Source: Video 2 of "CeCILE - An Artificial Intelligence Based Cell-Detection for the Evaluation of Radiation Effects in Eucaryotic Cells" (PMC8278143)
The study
The authors train a deep-learning detector (CeCILE, based on faster RCNN) to find and classify cells in label-free phase-contrast videos, and test it on cultured cells after proton irradiation or sham treatment.

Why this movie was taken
It is the sham control, CHO-K1 hamster cells handled like the irradiated sample but given no dose. Cells were seeded in a small well insert on gelatin-coated glass; the insert was removed before treatment. Single phase-contrast panel, no fluorescent marker, 10x objective, one image every 5 min for 2 days (frame 1 is 5 min, frame 576 is 48 h). No scale bar or clock is seen in the sample frames. White boxes, with a central dot and a class label, are the software's predictions, not a human check: liv (flat, attached), round (detached, high-contrast edge), div (daughters separating), dead (dark inside, bubbles).

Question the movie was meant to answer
How do the number, shape and state of unirradiated cells change over two days, and how well do the software's boxes match the visible cells?

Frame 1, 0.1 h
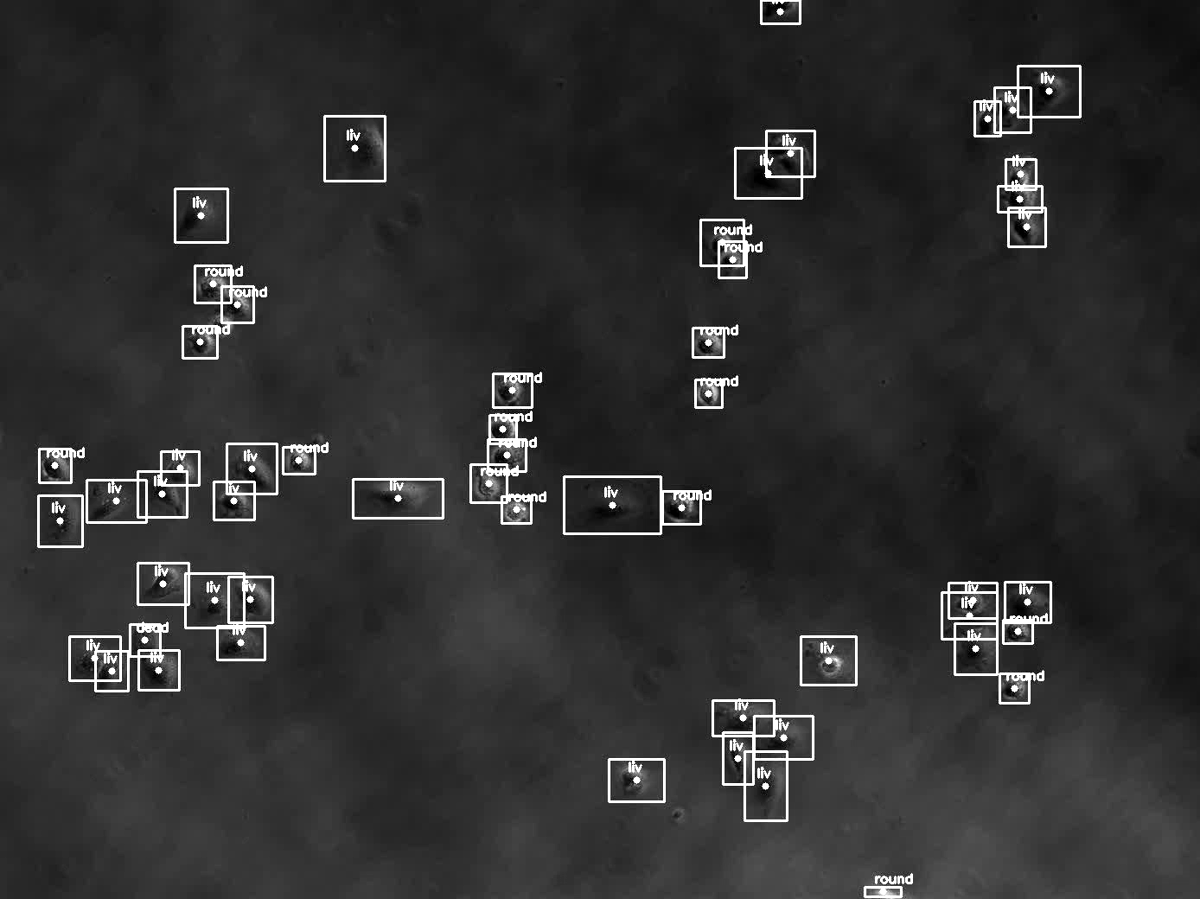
CHO-K1 cells are adherent, epithelial-like cells from hamster ovary. They grip the gelatin through integrin adhesions and spread by pushing out actin-rich lamellipodia. To divide, they loosen these adhesions and round up, then split and respread; in standard culture they do this roughly twice a day. Proton damage would be expected to slow or block that cycle through DNA-damage checkpoints or failed mitoses, so these unirradiated cells set the baseline for growth, shape and death, and with the insert gone they have open substrate to move into.

The population is now sparse, with about 55 boxed cells singly or in small groups, far from contact-limited. Roughly two thirds are labelled liv, and some are clearly spread, such as the two elongated cells near the centre, drawn out along one axis. About a third are called round, compact with brighter edges. That is too many to be mitosis alone in an unsynchronised culture, so many are probably weakly attached or retracted after handling; a single frame cannot separate these from cells entering division. No cell is labelled div, and one is called dead. Flat cells give little phase contrast, so labels in the crowded groups are the least certain.

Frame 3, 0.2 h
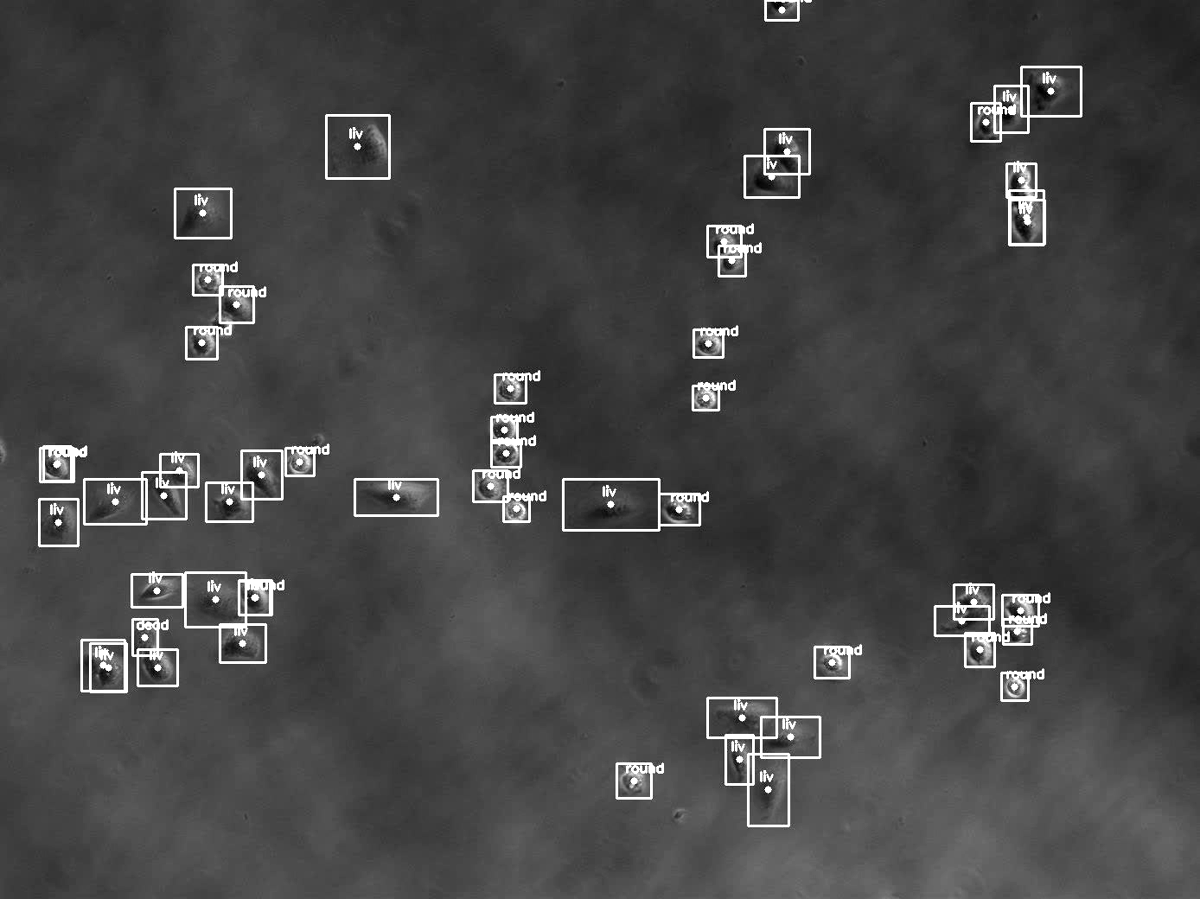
Over these ten minutes the culture mostly holds still. The two elongated central cells keep their drawn-out shape, and nearly every cell stays within about a cell width of where it was. That includes the cells called round, so most are probably still tethered to the gelatin by residual adhesions rather than floating free, despite the class being defined as detached.

The round calls rise from about 18 to about 24, mainly in the lower-right group and among isolated cells. Some of these cells may be retracting their margins as actomyosin tension outweighs weak adhesion after handling; mitotic rounding is possible for individuals, but no daughters are seen. However, overall contrast also sharpened, making edges easier to detect, and the isolated cell near the lower-right group already looked round when it was called liv. So part of the rise is reclassification, and overlapping double boxes on the left make the boxes an unreliable count.

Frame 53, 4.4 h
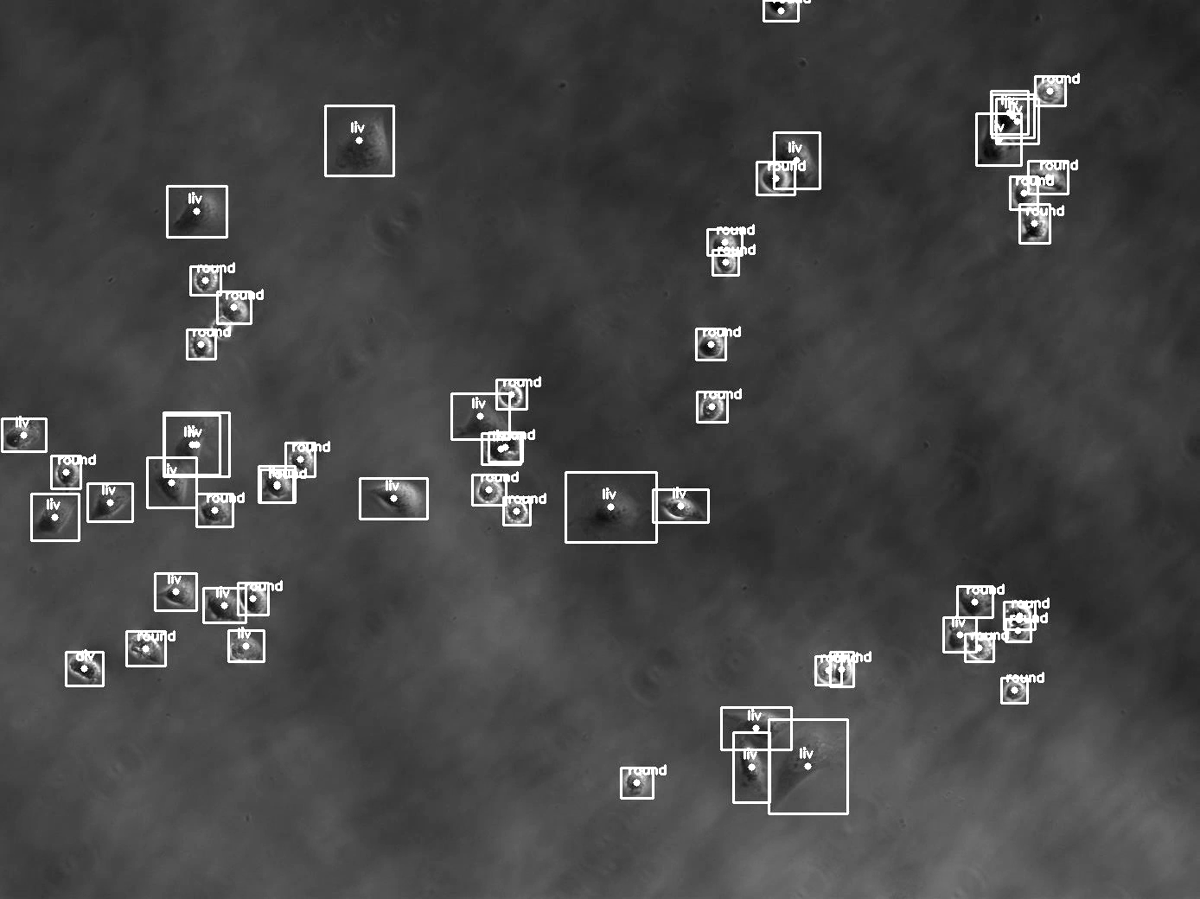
The culture is mostly redistributing between spread and retracted shapes, but one cell already divides. The isolated lower-central cell tightens into a smooth, bright-rimmed ball by about 3.8 h, is a waisted dumbbell called div at 4.2 h and two touching bodies five minutes later. That speed fits actomyosin-ring cleavage, so here the label matches real cytokinesis.

In the central column, a compact cell called round extends sideways into a flat cell by about 2 h and stays so; the cell beside the large central one elongates too. Both probably rebuilt adhesions and pushed out lamellipodia. The opposite happens in the upper-right group, where a broad cell shrinks and stays round for about two hours. Many others, including the three in the upper-left cluster, are round throughout. Normal CHO mitosis takes roughly an hour or less, so these are more likely poorly spread than mitotic.

One lower-left cell rounds up by 0.8 h and is called div, with an occasional round call, from 1.4 h onward without two daughters moving apart: a stalled division or, more likely, a false call. Its neighbour retracts into a speckled ball by about 0.6 h. "Dead" calls revert to round or liv, so death is not established.

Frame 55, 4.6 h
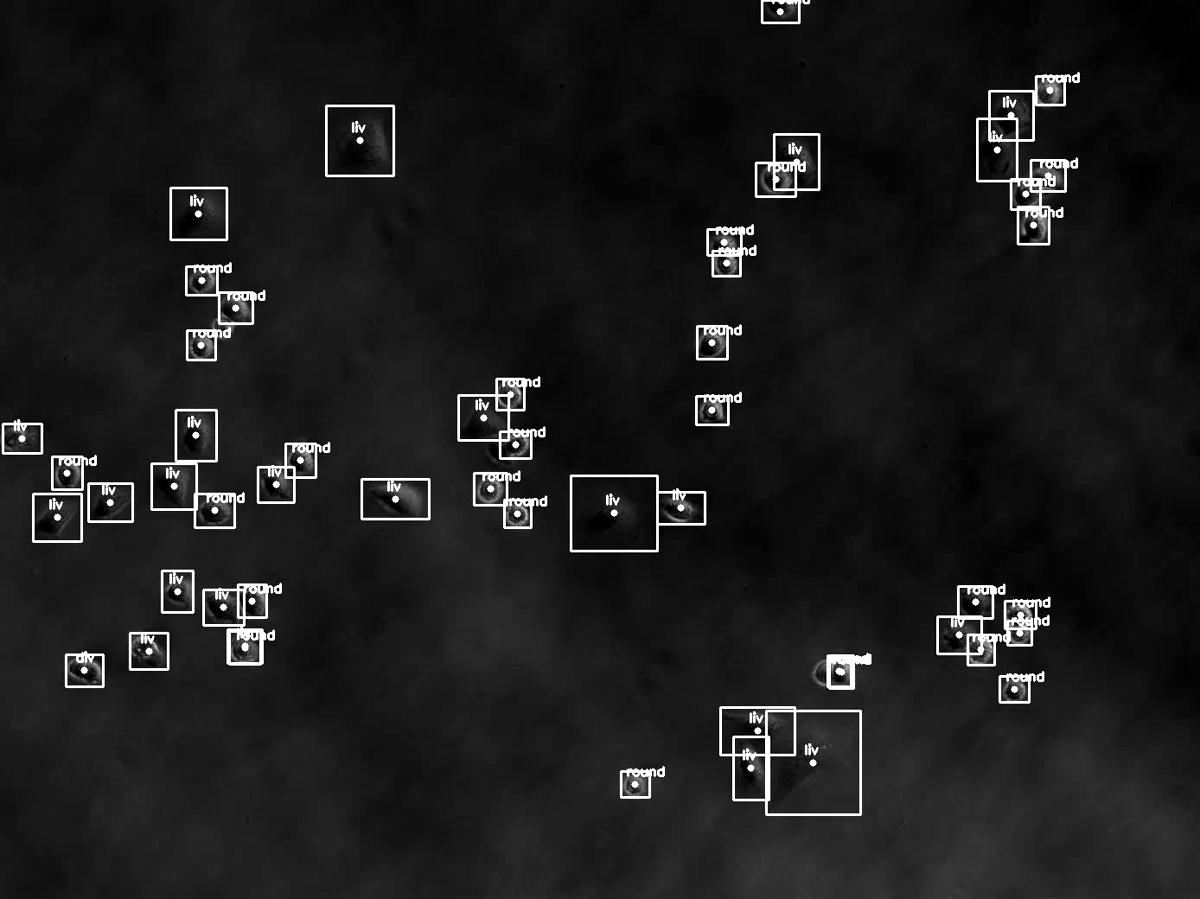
The culture stays almost still over these ten minutes, apart from one cell in the central group that is changing shape. It appears at 4.5 h as a bent, two-lobed body with a bright, uneven rim, and by now only its upper-right lobe is boxed, as round, with a fainter rounded outline beside it. It has carried that serrated rim since about 3.6 h without first becoming a smooth single ball, so actomyosin contraction pushing out a large bleb, or two bodies parting, is at least as likely as cleavage. Two daughters that stay apart and respread would favour division.

The lower-central daughters, cleaved about twenty minutes earlier, stay pressed together and rounded, as cells do before they rebuild adhesions. Their boxes collapse onto one daughter while the other persists unboxed as a pale lobe, so box number does not follow cell number.

The lower-left div cell still shows no separation more than three hours after it was first called div, making a false call more likely. One lower-left cell switches from liv to round as the image darkens, so detachment is uncertain.

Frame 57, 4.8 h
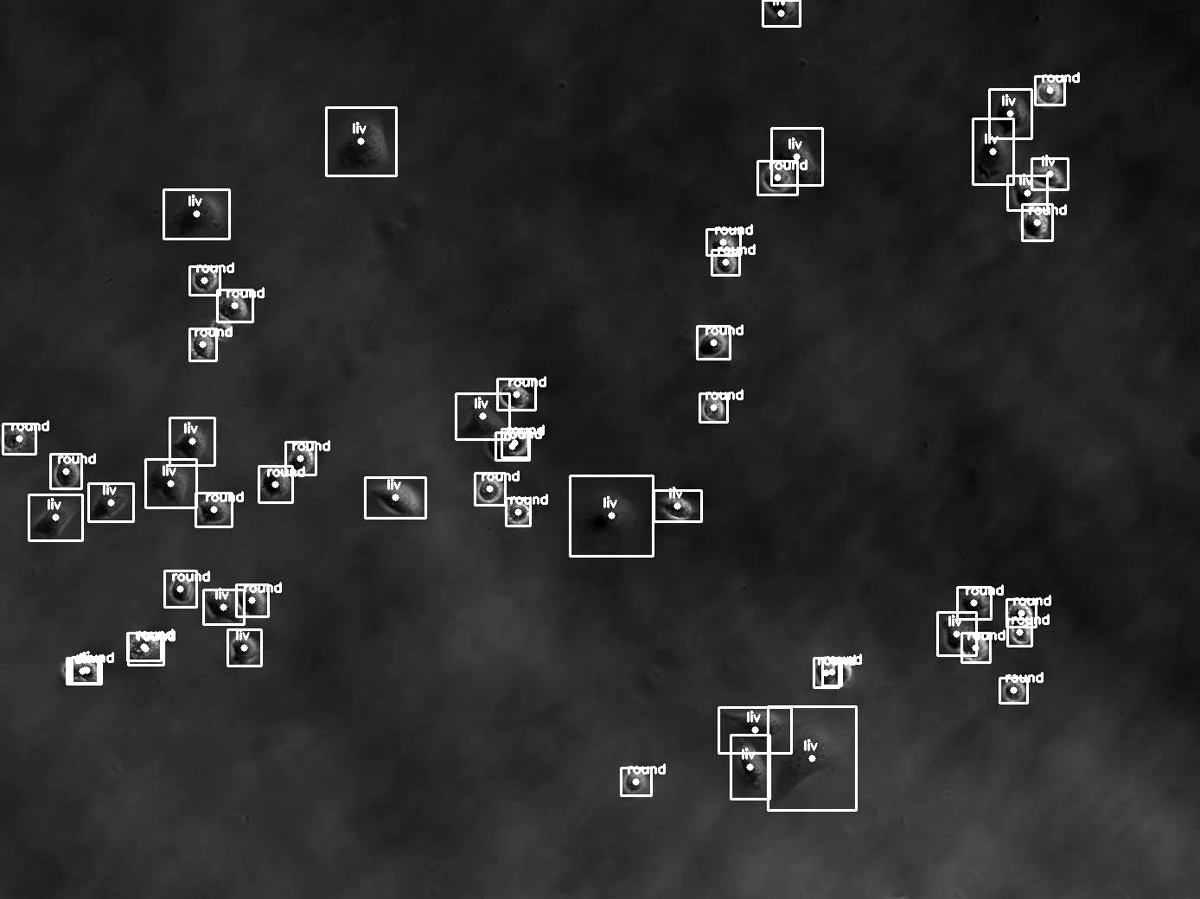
Little changes in the culture over these ten minutes, which suits cells that round and respread over tens of minutes to hours. The lower-left cell next to the one called div stands unboxed at 4.7 h as an oval with a bright, uneven rim and granular interior. It has been compact and speckled since about 0.6 h, so this is not new rounding, and four hours is far longer than a normal mitosis. The rough surface fits a stressed, blebbing or weakly attached cell. Its label flips between liv and round, and the detector drops it once before giving it overlapping boxes.

The lower-central daughters stay touching while the boxes jump from one to the other; both still wait to respread. The two-lobed cell in the central group has not visibly separated. A pale lobe now bulges beyond the stacked boxes on the div cell, which could be a bleb or a late attempt at cleavage, and the stacking itself adds no evidence.

The lower-left cell earlier relabelled round is called liv again with little change in shape, so that suspected detachment was probably label flicker. Elsewhere the spread cells hold their positions.

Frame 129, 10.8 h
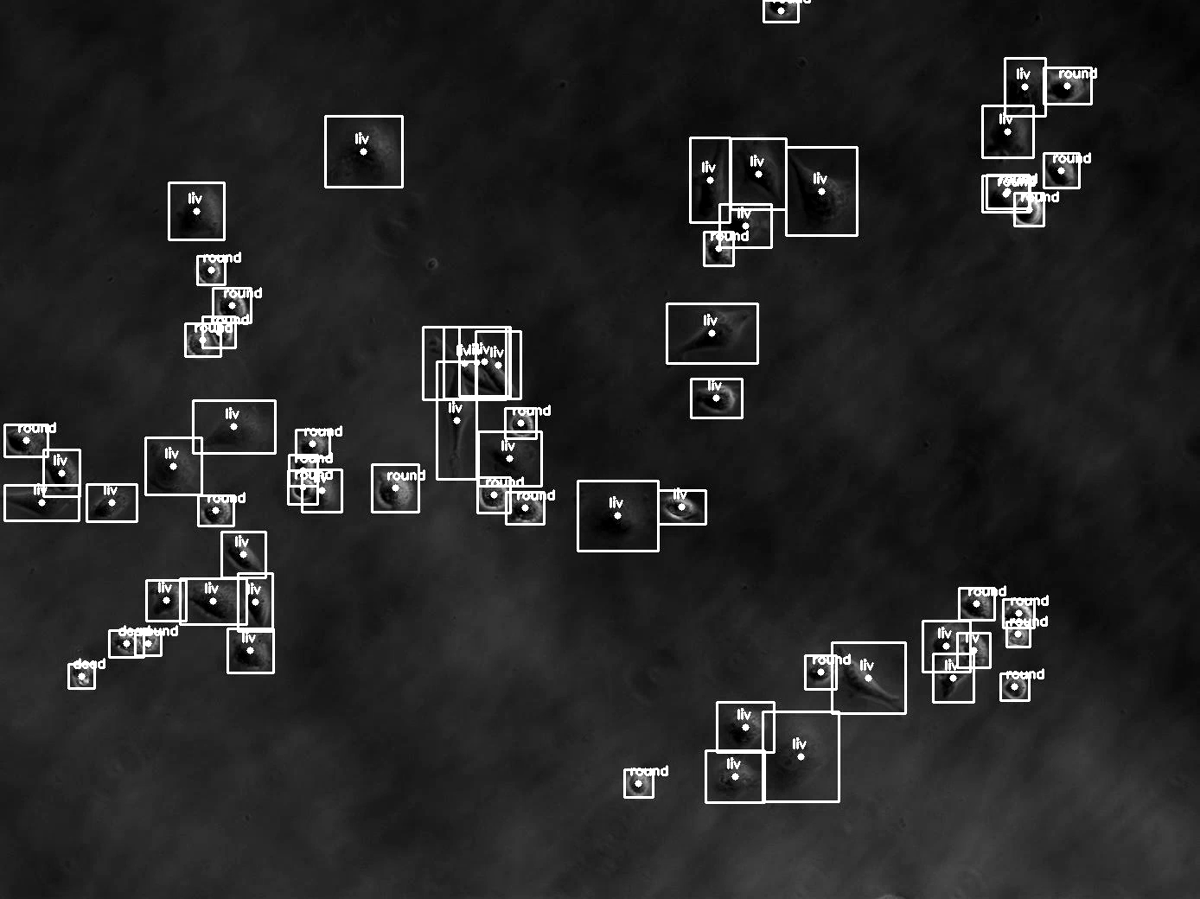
The culture has moved from settling into spreading and multiplying. A flat cell left of centre gives the clearest division: still spread at 10.3 h, it is a smooth ball by 10.4 h and two bodies by 10.8 h, so rounding to cleavage takes about half an hour. A bright-rimmed cell at the edge of the lower-left cluster apparently cleaves near 6.0 h, taking that cluster from four cells to five before it spreads. The lower-central daughters separate, and one becomes a polarized cell by 10.8 h.

Liv calls rise from about 22 to 33, though some are stacked boxes. In the right-of-centre column, compact cells flatten from about 7 h, and one now has drawn-out ends, supporting the view that they were poorly spread rather than mitotic. Rebuilt adhesions and actin protrusion probably drive this.

The two-lobed cell in the central group parts into two bodies by about 7.3 h, one of which flattens, but no smooth mitotic ball came first, so its division stays unproven.

The former div cell swings between one-lobed and two-lobed outlines from about 4.8 h, yet its lobes never move apart and it is now called dead, so death is more plausible. Its speckled neighbour becomes two small bodies called dead and round by about 9.6 h: division or fragmentation.

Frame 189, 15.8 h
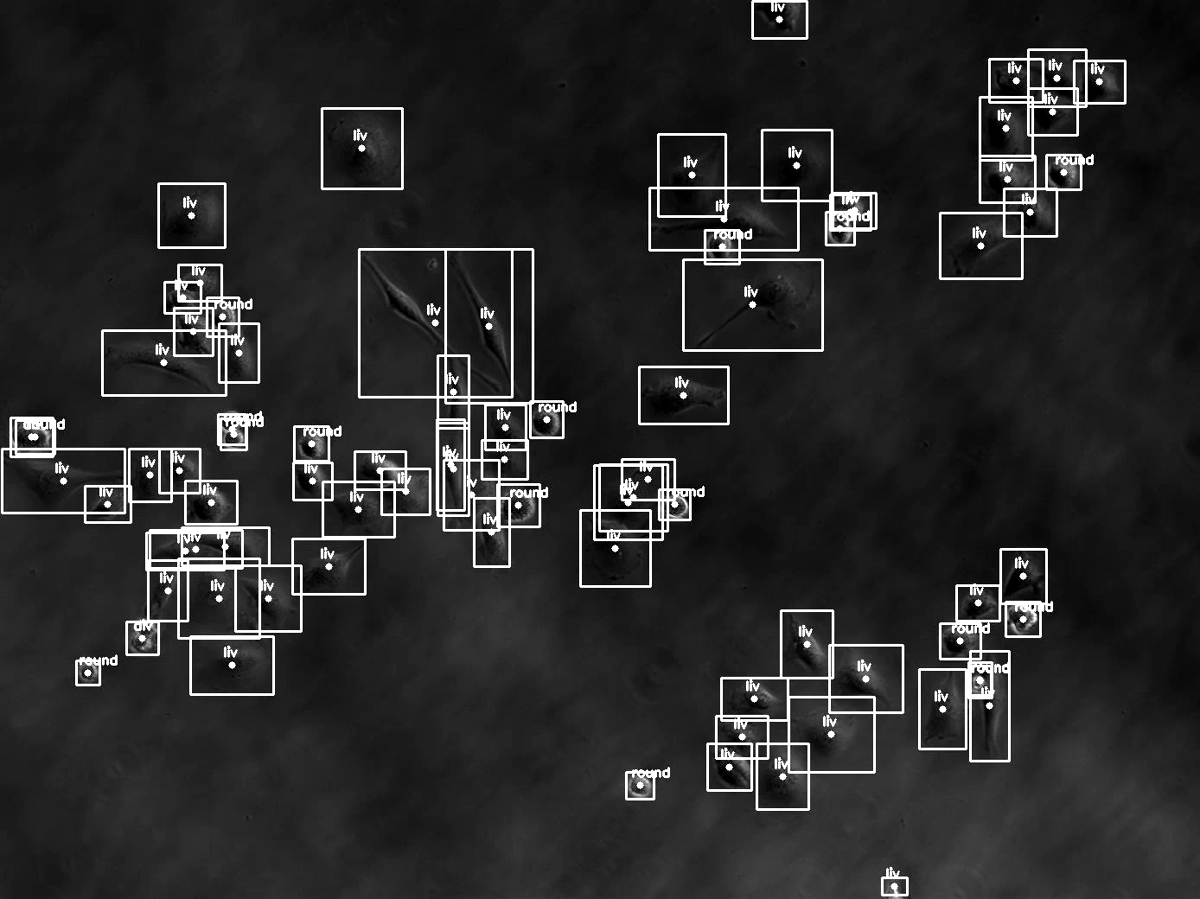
The culture is now clearly cycling, with several cells passing through spread, round and paired states quickly enough to be mitosis. A flat left-hand cell stays spread to 12.4 h, is round at 13.3 h and is two flattening cells by 14.1 h. The large cell right of centre rounds by 14.0 h and is two cells at about 14.7 h. The pair born left of centre at 10.8 h separates and spreads. Cortical actomyosin probably drives the rounding, and renewed adhesion the respreading.

The large lower-right cell departs from this: flat to 12.1 h and a ball by 12.3 h, it breaks into three lobes at 12.5 h. Two flatten within about twenty minutes, while a third, smaller body stays round between them until about 14.0 h. A tripolar spindle would explain this, though a large shed fragment is possible; multipolar spindles are reported in under 3% of unheated CHO mitoses (PMC6721694).

Liv boxes rise from about 33 to over 60, some stacked, through both division and flattening of long-round cells. The two central spindle cells steadily lengthen into open substrate, probably by actin protrusion at anchored ends. Another spindle cell draws its body into a ball, leaving a long thin process: tail retraction or mitotic entry.

The lower-left "dead" calls become round or div, so my stronger case for death now looks premature.

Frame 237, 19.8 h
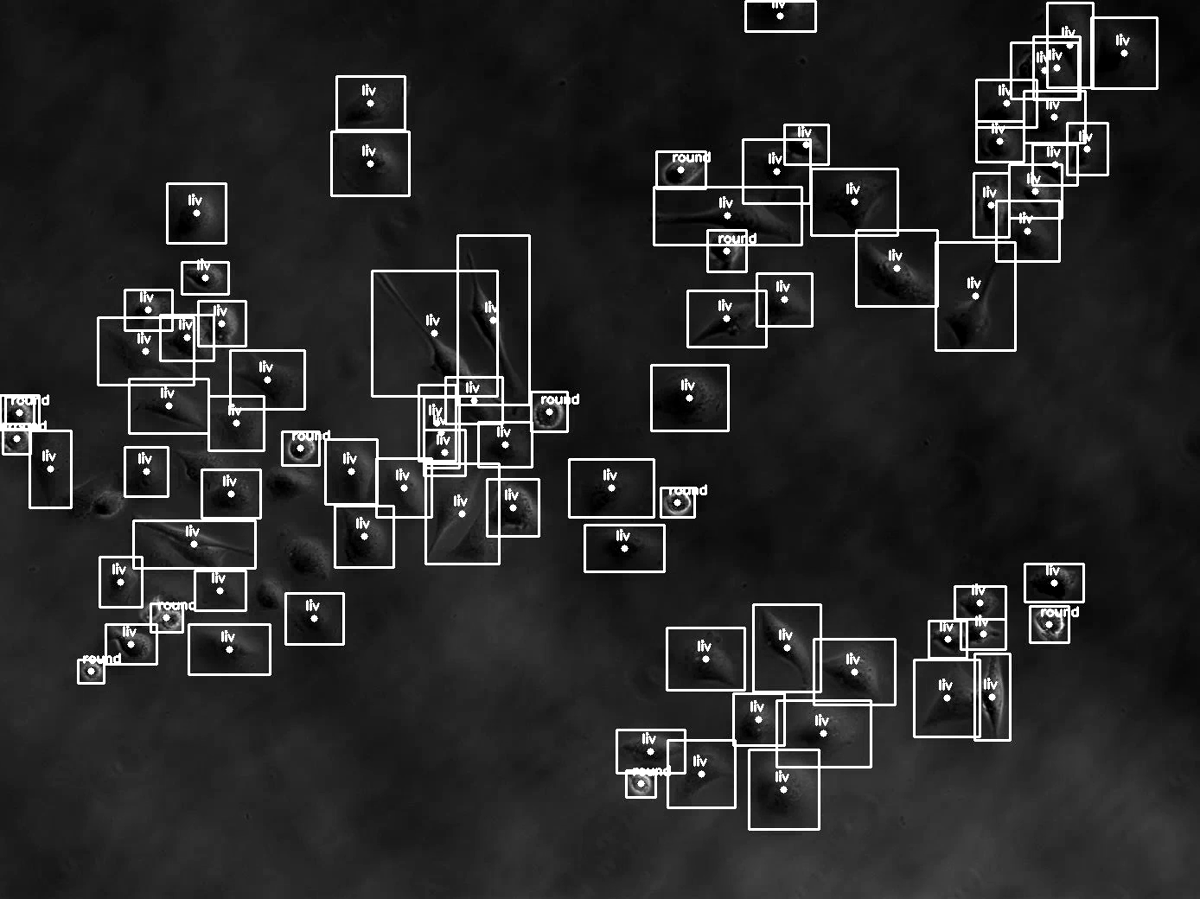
The culture is now in sustained proliferation. The isolated upper cell goes through a near-complete mitosis: flat at 15.8 h, round from 16.4 to 17.1 h, paired by 17.8 h, and two spread daughters now. The ball-shaped spindle cell resolves the same way, compact at 17.8 h and two cells by 18.4 h, so its retraction was mitotic entry. Several lower-left cells also round and pair, consistent with cell-cycle control intact without dose, although the chromosomes are not visible.

Daughters probably rebuild adhesions and lamellipodia and crawl apart; the upper-middle pair has flattened and moved into the gap beside the upper-right group. The left central spindle cell shifts its body downward along its axis, leaving a long trailing process.

Round calls fall from about 17 to 11. A few isolated bodies stay round throughout, unlike mitotic cells, and are probably poorly attached or dying. Several flat lower-left cells are now unboxed, so the detector undercounts there.

